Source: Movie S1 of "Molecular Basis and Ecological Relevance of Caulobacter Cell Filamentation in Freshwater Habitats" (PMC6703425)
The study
The authors examine the freshwater bacterium Caulobacter crescentus after prolonged incubation in stationary phase, when cultures are known to contain a minority of long, helical filamentous cells among many small cells. They study the physiology of these filaments, what triggers them and what use they might be.

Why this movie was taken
It is part of the basic description of cells from old cultures. Cells from a 10-day-old culture in PYEX (complex peptone-yeast extract medium with 0.3% xylose) were placed on a 1% agarose pad containing fresh PYE medium and kept at 30°C under the microscope. The strain is not named in the caption; it is presumably the laboratory wild type NA1000. Single panel, greyscale, apparently phase contrast (cells dark on a grey background), with no fluorescent marker. The paper's general method is a 100x objective. Frame interval and total duration are not stated, and the frames shown have no clock or scale bar.

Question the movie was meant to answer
What do the filamentous cell and the small cells from an old culture each do after transfer to fresh medium?

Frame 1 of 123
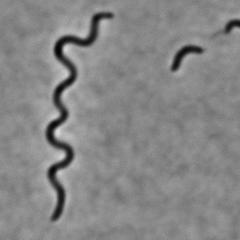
A filamentous *Caulobacter crescentus* cell lies beside two small cells, all from a 10-day-old culture and now on fresh PYE. Normally this bacterium couples growth to division: DnaA and CtrA time chromosome replication and cell-cycle progression, FtsZ builds a ring near midcell, and division yields a stalked cell and a motile swarmer. The filament has evidently uncoupled the two, elongating without dividing, as its contour is about seven and a half times that of the fully visible small cell. Its wavy course is the two-dimensional view of a helix. In other work, crescentin, a filament along the inner curve of the cell, bends short cells into crescents and itself becomes helical in the helical cells of old stationary cultures [PMC2816638]; the curved small cell fits the same geometry.

The filament appears intact, uniformly dense in phase contrast and nearly constant in width, with no clear constriction, so no division site is visibly closing. A faint, thin extension from the cell at the field edge is probably its stalk. Density alone cannot prove viability, and this single frame shows no growth. The test is whether fresh nutrients restart elongation in each cell type, and whether the filament then restores division, at its ends or along its length, or remains blocked or dies.

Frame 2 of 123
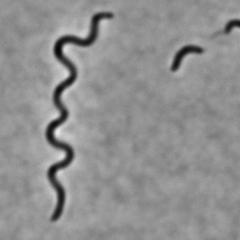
Neither the filament nor the small cells visibly grow or divide over this single interval. The filament keeps the same ends, the same bends and an even width with no new constriction, and the curved small cell and its neighbour at the field edge hold their length and position. All three therefore lie still on the agarose, with no sign of swimming, so later changes in length or shape can be read as growth rather than drift.

This does not separate dormancy from slow growth. Cells leaving stationary phase typically need a lag to rebuild ribosomes and metabolism before elongating, but with the frame interval unknown, a growing cell could also have lengthened too little to detect. The cells stay dense in phase contrast, so none shows the sudden loss of contrast expected from lysis.

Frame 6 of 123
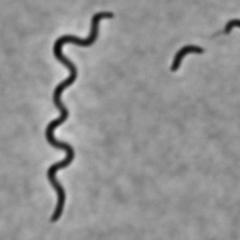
The filament is probably already growing, though slowly. Its contour gains almost one percent over these four frames, several times the measurement scatter, and its silhouette enlarges slightly, while the small cell's length and area stay the same. The gain is too finely spread to show by eye: ends and bends stay in place, as expected if new wall is inserted at many points along the body. Fresh PYE has therefore not left the filament in a complete lag. *Caulobacter* growing fully in PYE at 30°C doubles in roughly an hour and a half and would gain this much in about a minute, so unless the frames are that close together the filament is running well below full rate, probably while it rebuilds ribosomes and metabolism.

The small cell's stillness is weak evidence, since the same percentage would be lost in the scatter of so short a cell. In other work on *Escherichia coli*, cells leaving long stationary phase split into those that grow at once, those that wait and those that never resume [PMC8858994]. No constriction has appeared, and all the cells remain dense, so nothing suggests that the change of medium has burst any of them.

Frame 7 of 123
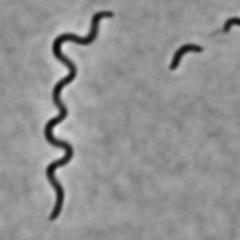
Neither the filament nor the small cells change measurably over this single interval, which is too short to show growth as slow as the filament's. At the rate of the preceding frames the filament would add only about a fifth of one percent, close to the scatter of the measurement, so the lack of change here does not argue for a pause. All cells shift together by about a third of a cell width, by the same amount and in the same direction, as expected if the pad or stage moved; bacterial motility or growth would not carry separate cells identically.

Apart from that shift, the filament keeps its bend spacing, end-to-end length and width, and the small cell keeps its curvature, so there is no sign of swelling or of water entering either cell. No constriction has appeared, and every cell stays phase-dense, so there is no sign of lysis. Whether the slow growth will speed up, and whether the small cells will join in, remains open.

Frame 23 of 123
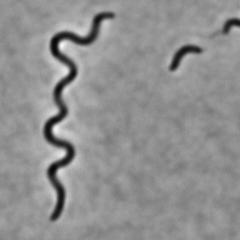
The filament elongates slowly and steadily, with no detectable change in the small cells. It gains about three percent in contour over this interval at an even pace of nearly 0.2 percent per frame, the same pace as in the first frames, so no lag ends here. Its bends have deepened slightly: the large bend near one end bulges outward and bends farther along shift a little to opposite sides, whereas drift would move them together, as it does the small cells. With the ends nearly fixed, added wall would have this effect if friction with the agarose diverted length sideways; in other work, most rod-shaped bacteria insert wall dispersed along their sidewalls, and *Caulobacter* also elongates at midcell before dividing [PMC8429850]. Relaxation of the helix against the pad could mimic some of this, so continued gain is the test.

The curved small cell keeps its length and curvature, but three percent is close to the limit of what could be resolved in it, so it need not be dormant. No constriction appears in the filament: it is growing, but division has not visibly resumed.

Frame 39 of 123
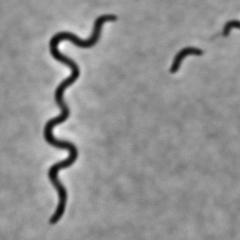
The filament keeps growing and is now speeding up: it gains between four and five percent in contour over this interval, half again as much as in the one before. Once the drift shared with the small cells is discounted, several bends along its length bulge farther sideways, and the end beyond the large bend extends slightly outward. Because the change is spread over several bends, new wall is probably being inserted at many places along the sidewall rather than only at a pole, with the agarose holding the body enough to turn much of the added length into deeper waves. The body also thickens by a few percent while the small cell does not, so this is unlikely to be focus. Relaxation of a helix would not add contour and width together, so growth is now much the better explanation.

The curved small cell shows no measurable lengthening, and the filament's accumulated gain of almost nine percent should by now show in it. The filament has no new constriction: a slightly paler stretch near its middle was already there and may just lie out of focus. Growth has therefore resumed before any visible division.

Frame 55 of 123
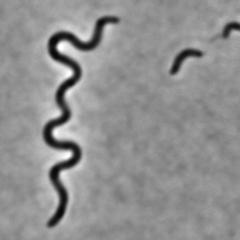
The filament is growing faster: it gains about seven percent in contour length over this interval and thickens by about another four percent, so its growth rate keeps rising as biosynthesis recovers. After discounting the drift shared with the small cells, both ends push outward while bends between them bulge to opposite sides. Relaxation of the helix should trade wave depth against end-to-end length, so gains in both, with a gain in girth, make wall insertion the clear explanation. The added length is spread along the body, as expected if sidewall synthesis works at many sites and friction with the agarose buckles part of it sideways.

The curved small cell still shows no lengthening and no widening. Growth at the filament's rate should by now have added up to an easily detectable gain, so it remains in lag, is growing far more slowly or cannot grow. The filament has no deepening constriction; its paler middle stretch has not narrowed, so growth still precedes visible division.

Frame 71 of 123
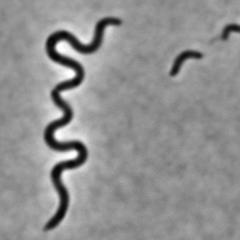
The filament keeps growing and may now be dividing near its middle. A smooth bend just under halfway along its contour becomes a sharp corner abruptly, over one or two frames about a third of the way into this interval, and the corner persists while the rest of the body lengthens gradually. Uniform wall growth should deepen a bend smoothly; a sudden kink suggests a local weak point giving way under the bending stress that growth creates. The likeliest weak point is a division site, where FtsZ-directed constriction has thinned the connection enough to act as a hinge. The body looks slightly narrower at the corner, but no gap is visible, so separation is not shown and mechanical buckling remains possible.

Elsewhere, both ends extend outward and the bends deepen, adding about ten percent of contour over this interval, and the body keeps thickening, so elongation is still speeding up on both sides of the kink. The curved small cell remains dense with no measurable growth, strengthening the contrast in recovery between the two cells.

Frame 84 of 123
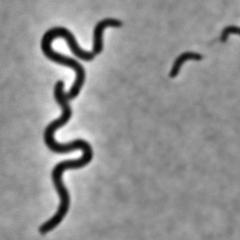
The filament has resumed division: it separates at the sharp corner, confirming that earlier hinge as a division site. The break is abrupt. One daughter suddenly shows a free, rounded end while the other's new end slides past and rests against its flank, as if growth stress had been held by a thin remaining bridge. Both daughters stay dense, so this is sealed septation rather than rupture. Underneath, FtsZ-guided wall synthesis probably built the new poles, and hydrolases then cut the last shared wall.

Soon afterwards, a second sharp corner with a notch forms in the shorter daughter, marking off a terminal piece only slightly longer than the small cell. It is probably another division site, though separation is not shown. A new bend by this daughter's fresh end could be a third, or just the tip deflected by its sister. Sites thus seem to act one after another while both daughters keep elongating, their bends bulging further. The curved small cell still shows no growth.

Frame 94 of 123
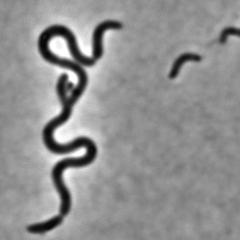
The longer daughter is now setting up its own division site, near the filament's old end: late in the interval its smooth terminal bend sharpens into a corner with a narrow, paler notch, and the end piece swings outward. That piece is roughly as long as the small cell, like the one hinged off the other daughter, whose corner persists without separation. Division near both old ends therefore seems to mark off pieces close to normal cell size. In other work, MipZ, concentrated near ParB-bound chromosome origins, inhibits FtsZ close to the poles; such spacing probably operates here, but is not visible.

Where the sisters touch, their new ends rearrange abruptly midway through, leaving a small dark stub between them. It could be a tip folded back at a hinge, or a small division product; overlap prevents a decision, so the possible third site stays unproven. Both daughters' bends still widen as they elongate, while the curved small cell shows no growth.

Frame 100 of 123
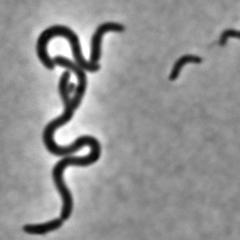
The shorter daughter is now dividing at several places, which turns the regrowing filament into a chain of shorter cells. Its large loop first develops a slight kink on the side nearest the sister, and the kink sharpens gradually. Between the last two frames it snaps, leaving two dense, blunt ends side by side. Both pieces keep their contrast, so this looks like completed septation, with bending stress in the growing loop springing the new poles apart once hydrolases cut the last shared wall.

The older hinge in this daughter also seems to have parted: midway through, the loop's end abruptly pokes past the terminal piece. They still touch, so this is probable rather than certain. The looped piece between the two sites is more than twice the small cell's length, so early divisions do not all yield normal-sized cells, and it may divide again.

The longer daughter keeps extending, its end piece still joined at the narrow notch. The dark stub remains unresolved, and the curved small cell shows no growth.

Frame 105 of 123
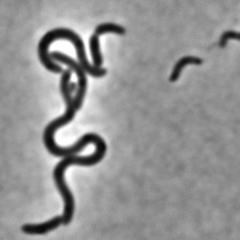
The former filament's fragments keep growing and dividing, and the longer daughter has probably released its old-end piece. Its narrow notch stays joined until the last step, when the longer daughter's tip abruptly juts past the piece. This is the sideways slip expected once hydrolases cut the last shared wall, though the two still touch.

At the other end, the terminal piece of the shorter daughter now hinges at its own middle. A smooth bend becomes a corner during the second half of the interval, then shows a paler notch. FtsZ-guided constriction is the likely cause; separation is not shown. With the piece now roughly half again as long as the small cell, near-midcell division, as in normal-sized cells, may be returning.

The looped piece slides past its neighbours at both ends as it elongates, strengthening the case that both its junctions have parted. The longer daughter's side bend also bulges outward, so growth and division proceed together. The curved small cell shows no growth.

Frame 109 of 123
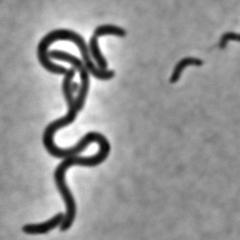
The former filament's pieces are mostly growing over this interval, and their movement strengthens the case that earlier divisions were completed. Both ends of the looped piece advance steadily past their neighbours, so it is lengthening rather than just sliding. It probably gains several percent of its length in four frames, where the whole filament earlier needed about sixteen, so growth has sped up, as expected once ribosomes and wall synthesis recover. The longer daughter's tip slides farther past its old-end piece, making their separation much more convincing, and its side bend bulges outward.

The hinged terminal piece rotates at its notch: the half next to the looped piece tilts most noticeably late in the interval, following that piece's advancing end. Its neighbour's growth probably levers it about a thin division site, but the halves remain joined or touching. No new division is clear, the dark stub is unchanged, and the curved small cell still shows no growth.

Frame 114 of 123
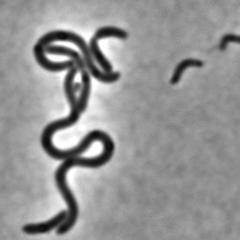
The former filament's pieces keep growing, and the looped piece may be forming another division site about a third of the way along its length. Its rounded loop flattens progressively, with the two arms drawing together, until the far turn tightens into a corner that is clearest in the last step. A weak FtsZ-directed constriction would hinge this way. However, the neighbouring piece enclosed by the loop ends against the inside of this turn and its tip advances with it, so that tip may simply be pushing the turn outward. No gap or clear notch is visible, so a new division is not shown.

The looped piece's free end slides steadily farther past the hinged terminal piece and carries that piece's near half along, while the halves stay joined or touching. The longer daughter's bends bulge to both sides and its tip slips farther past its released old-end piece, as expected if wall is still being inserted along the body. The dark stub has not grown, unlike its neighbours, and the curved small cell still shows no lengthening.

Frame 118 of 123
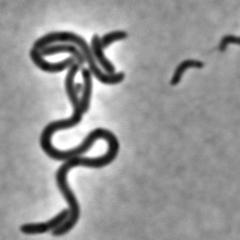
The terminal piece of the shorter daughter has completed the division its midpoint hinge foretold. In the first step the corner opens abruptly: one half's tip juts past the joint while the other is left with its own end against its sister's flank. Both stay dense, as expected when hydrolases cut the last wall between sealed poles. One product is about the small cell's length and the other is shorter, so division is now yielding cells of near-normal size.

The piece enclosed by the loop has probably divided too. Near the crowded crossing, its course toward the sister contact breaks: a dense, blunt end with a pale gap appears by the middle of the interval and persists. Overlap there makes the pairing of ends uncertain.

The looped piece extends, and its far turn gains a small notch in its outer edge beside the corner. The corner softens a little by the end of the interval, but the notch remains, as it did at the earlier hinges, so a division site there is becoming more likely. The enclosed tip still touches the inside of the turn, so pushing is not excluded. The longer daughter keeps bulging and sliding past its released piece. The curved small cell still shows no growth.

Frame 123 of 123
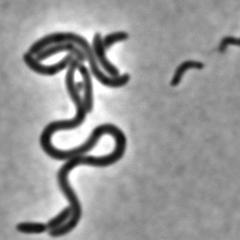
The filament's descendants are still growing and dividing at the end of the movie. The old-end piece released by the longer daughter has probably divided near its middle: its bent junction narrows and a pale gap opens by the last frame, leaving two dense cells about two-thirds as long as the curved small cell. The piece near the sister contact now shows a blunt free end at each side, and both ends advance, so the division suspected at the crowded crossing is more convincing.

The looped piece's far turn sharpens further into a corner, with its outer notch still present, and a pale spot opens between the corner and the enclosed tip. Pushing by that tip is therefore a weaker explanation, and a constricting division site a better one, although the two arms stay joined. The arm leading toward the sister contact also turns angular in the last frames, which could be another early site. The longer daughter only bulges further, without a clear new notch.

The curved small cell never measurably grew. Here, the filament resumed growth, at first slowly and then faster, and then divided serially. One small cell cannot show whether its kind is dead, dormant or merely slower.

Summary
*Caulobacter* normally couples elongation to chromosome replication and FtsZ-directed division. The filament had uncoupled them in old culture, and this movie shows it recoupling them on fresh PYE. With no clock, times are frame numbers. The filament grew from the first frames, too slowly to see by eye: nearly 0.2 percent of contour per frame through frame 23, with no visible complete lag, rising smoothly to about 0.6 percent per frame by frame 74. Bends deepened, ends pushed outward and the body thickened, fitting wall insertion along its length; the rise probably reflects recovery of ribosomes and metabolism. A hinge appeared just under halfway along at frames 61–62 and parted at 75. The shorter daughter then divided serially (about 98–118), while the longer daughter hinged near its old end at 92 and released an end piece (about 105–109), which probably divided by 123. By the end the descendants' combined length was about two and a half times the original, by rough tracing. Contrast stayed high in the main pieces, so separation was septation rather than lysis. FtsZ and the hydrolases acting on the shared wall are inferred. The small cells did not measurably grow.

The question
The movie answers this partly. For the filament the answer is clear: it resumes growth almost at once (measurable within the first frames, four percent by frame 23, seventeen percent by frame 55) and division later (hinge at 61–62, first separation at 75), and by frames 105–123 it has become several cells, some near normal size. It therefore remained viable, and its division block was reversible.

For the small cells the answer is limited. The curved one keeps its length within about one percent from frame 2 to 74, and its overall shape and extent to frame 123, while the filament's lineage more than doubles, so slow growth hidden by resolution is unlikely. The other, cut by the field edge, also shows no clear growth; more of it enters the field by drift. Two cells cannot represent the population, and non-growth here does not distinguish death, dormancy or a longer lag. In *Escherichia coli* from long stationary phase, immediate, delayed and non-growing cells coexist [PMC8858994].

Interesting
1. Division sites fire in sequence: first near mid-length, then toward the old ends and within the shorter daughter, while the longer daughter's main body stays undivided at frame 123. The second hinge appears within one or two frames of the first separation. Local chromosome segregation and MipZ gradients may decide which sites mature. The order is fairly certain, the mechanism a guess. Image FtsZ, MipZ and ParB fusions during recovery.

2. The filament thickens as it grows. Its width rises by about 15 percent by frame 71 and probably about 30 percent by 105, while the small cell in the same field keeps its width, which argues against a focus change. Recovery therefore probably restores girth as well as length. Confidence is moderate, because halos from neighbouring cells affect later phase edges. Measure width with a membrane dye at controlled focus.

3. The dark stub between the sisters, visible from frame 88, never grows. It appears when the shorter daughter's bent new tip is abruptly replaced, so it is probably that tip folded back or pinched off. From about frame 94 to 114 it also pales, more than the cells beside it, which could mean loss of contents or a shift out of focus. It could be a DNA-free product of misplaced division. Confidence in its identity is low. A DNA stain with a membrane dye would distinguish these, and repeated movies would show whether recovering filaments regularly shed such pieces.

